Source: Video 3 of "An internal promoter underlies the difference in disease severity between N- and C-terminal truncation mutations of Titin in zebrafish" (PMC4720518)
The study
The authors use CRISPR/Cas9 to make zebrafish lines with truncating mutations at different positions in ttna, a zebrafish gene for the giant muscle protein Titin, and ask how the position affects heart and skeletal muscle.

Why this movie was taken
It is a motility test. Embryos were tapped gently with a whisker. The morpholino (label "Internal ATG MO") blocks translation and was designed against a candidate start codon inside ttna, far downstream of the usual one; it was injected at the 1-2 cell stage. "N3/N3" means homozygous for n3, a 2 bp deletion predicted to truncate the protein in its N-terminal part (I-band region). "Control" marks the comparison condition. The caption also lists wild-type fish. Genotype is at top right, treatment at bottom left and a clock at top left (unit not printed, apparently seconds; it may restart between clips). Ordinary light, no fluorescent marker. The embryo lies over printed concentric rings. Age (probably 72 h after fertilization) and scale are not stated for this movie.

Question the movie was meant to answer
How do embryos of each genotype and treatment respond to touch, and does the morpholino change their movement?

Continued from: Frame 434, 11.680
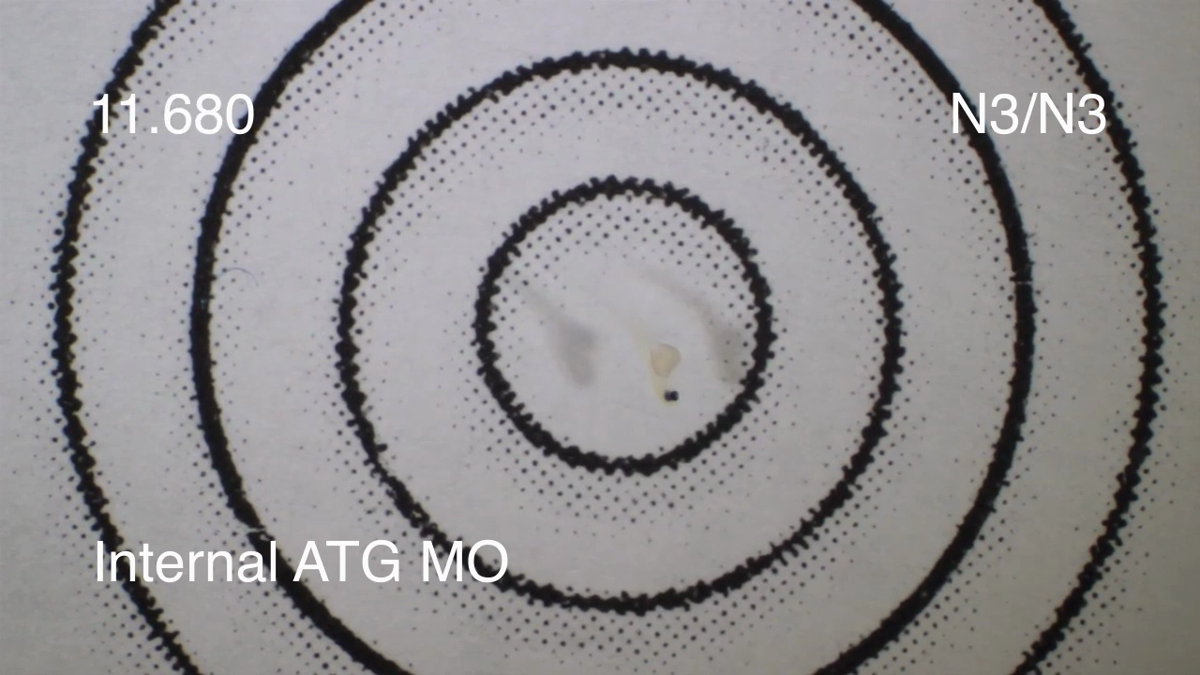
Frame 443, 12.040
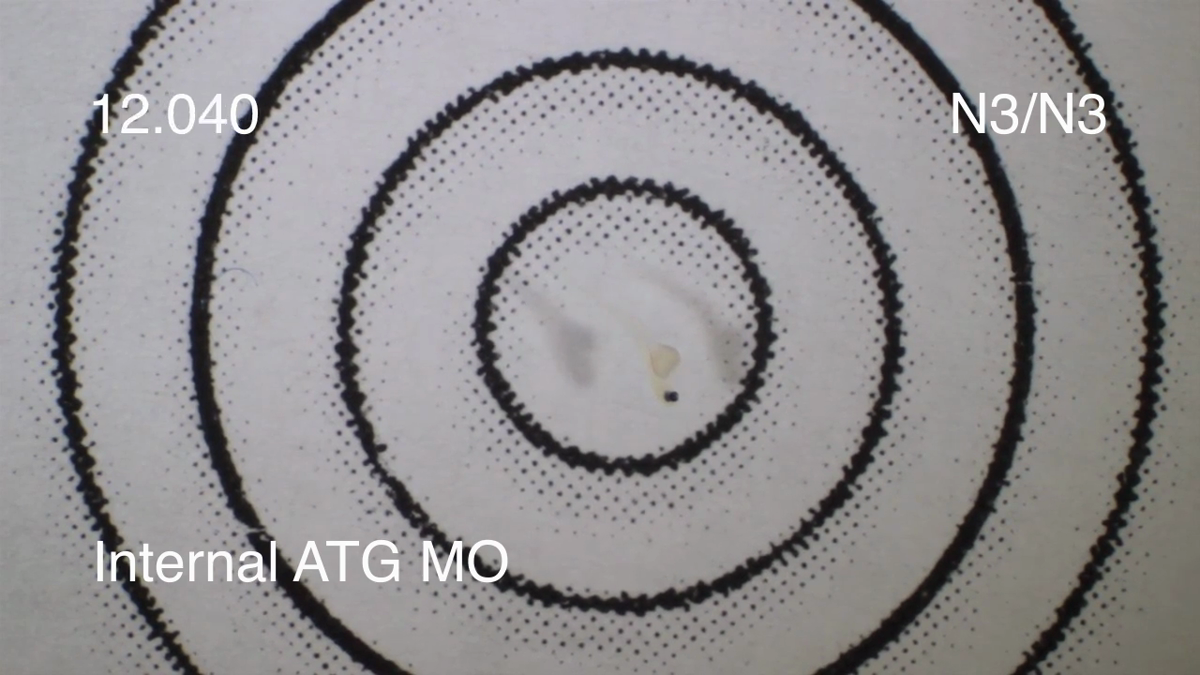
The morpholino-injected n3 homozygote remains motionless, with no visible change in muscle activity. From 11.680 to 12.040 its eyes, belly and paired body shadows hold position and shape, even in views only 0.04-0.08 s apart, so there is no swimming and no visible trunk bend, although a very small or brief twitch could be missed.

About two seconds after the probe left the water, the embryo shows no delayed escape. Its earlier shifts stopped whenever the probe stopped pushing, which fits passive movement better than self-driven movement. Two eyes show, close together and partly overlapping, so it probably rests tilted between its side and upright. That posture is weak evidence of muscle failure, because healthy larvae without an inflated swim bladder often rest on their side.

This stillness adds little to the case for lost C-terminal Titin, which rests on the failed responses during prodding.

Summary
Touch excites skin sensory neurons, which drive hindbrain and spinal circuits; motor neurons then make trunk muscle bend the body and beat the tail. Each beat needs sarcomeres whose thick filaments are held in place by Titin.

In the first clip, the uninjected n3 homozygote rests while the whisker enters the water at about 02.7. It is still in place at 03.160, shoots head-first over the inner ring at 03.200 and is out of view by 03.240. It stays away to the end of the clip, so an early truncation leaves enough trunk force for a fast escape.

In the second clip, the morpholino-injected n3 homozygote stays within the inner ring despite prodding from about 02.3 to 09.9. Each clear shift, including the largest at 09.040-09.240, happens while the whisker sweeps across it, goes the same way and stops when the whisker stops. The last push, at about 09.600-09.840, returns it close to its starting place. It then lies still for two seconds after the probe leaves. The clip runs on without a visible cut or loop: the embryo shows one eye before the test and two afterwards.

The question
The movie answers partly. The uninjected n3 homozygote escapes within about 0.08 s of its first visible movement, whereas the injected one makes no escape in more than seven seconds of prodding. The morpholino is thus associated with severely reduced movement in this mutant. This fits an internal start that supplies C-terminal Titin to trunk muscle. Zebrafish ttna has such a source: an internal promoter makes Cronos, a short Titin with the A-band and M-band parts, and lines truncated beyond that promoter have more disrupted skeletal muscle than lines truncated before it (PMC12854356).

A companion movie of the same study gives the range of responses: a wild-type embryo and an n3 homozygote swim away from the probe, whereas three mutants truncated toward the C-terminus stay beside it. The injected embryo resembles the latter.

There is one embryo per condition, however, and no injected wild-type fish appears in this movie, so toxicity or an effect unrelated to n3 cannot be excluded. The movie shows neither Titin protein nor sarcomeres, and cannot separate muscle failure from failed sensation or motor drive.

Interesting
1. The injected mutant may keep some contraction too weak to see, powered by residual Titin or *ttnb*, but no movement here requires it: even in the largest jump the belly travels with the whisker. Confidence that the shifts are passive is moderate to high. High-speed video of electrically stimulated trunks, with and without *ttnb* knockdown, would test for hidden force and separate muscle failure from nerve failure.

2. The uninjected mutant has reddish streaks by its belly yet escapes. This could be blood pooling from weak heart function, so heart muscle may depend more on full-length Titin than trunk muscle does. In other work, Cronos transcripts are abundant in skeletal muscle but low in developing hearts (PMC12854356). Confidence is low for the streaks, because heartbeat is not resolved. Heartbeat and blood-flow imaging, with Titin isoform blots from each tissue, would test it.

3. Rescue by a short Titin may be incomplete or vary between lines. The n3 homozygote here escapes fast, but in another study embryos truncated before the internal promoter gave only a tremor to touch at 3 days, with some misaligned and broken myofibrils (PMC12854356). Differences in *cronos* or *ttnb* level, or in how strongly the fish is touched, could explain this; confidence is low. Repeated touch tests of both lines side by side, with force and Titin isoform measurements, would help.

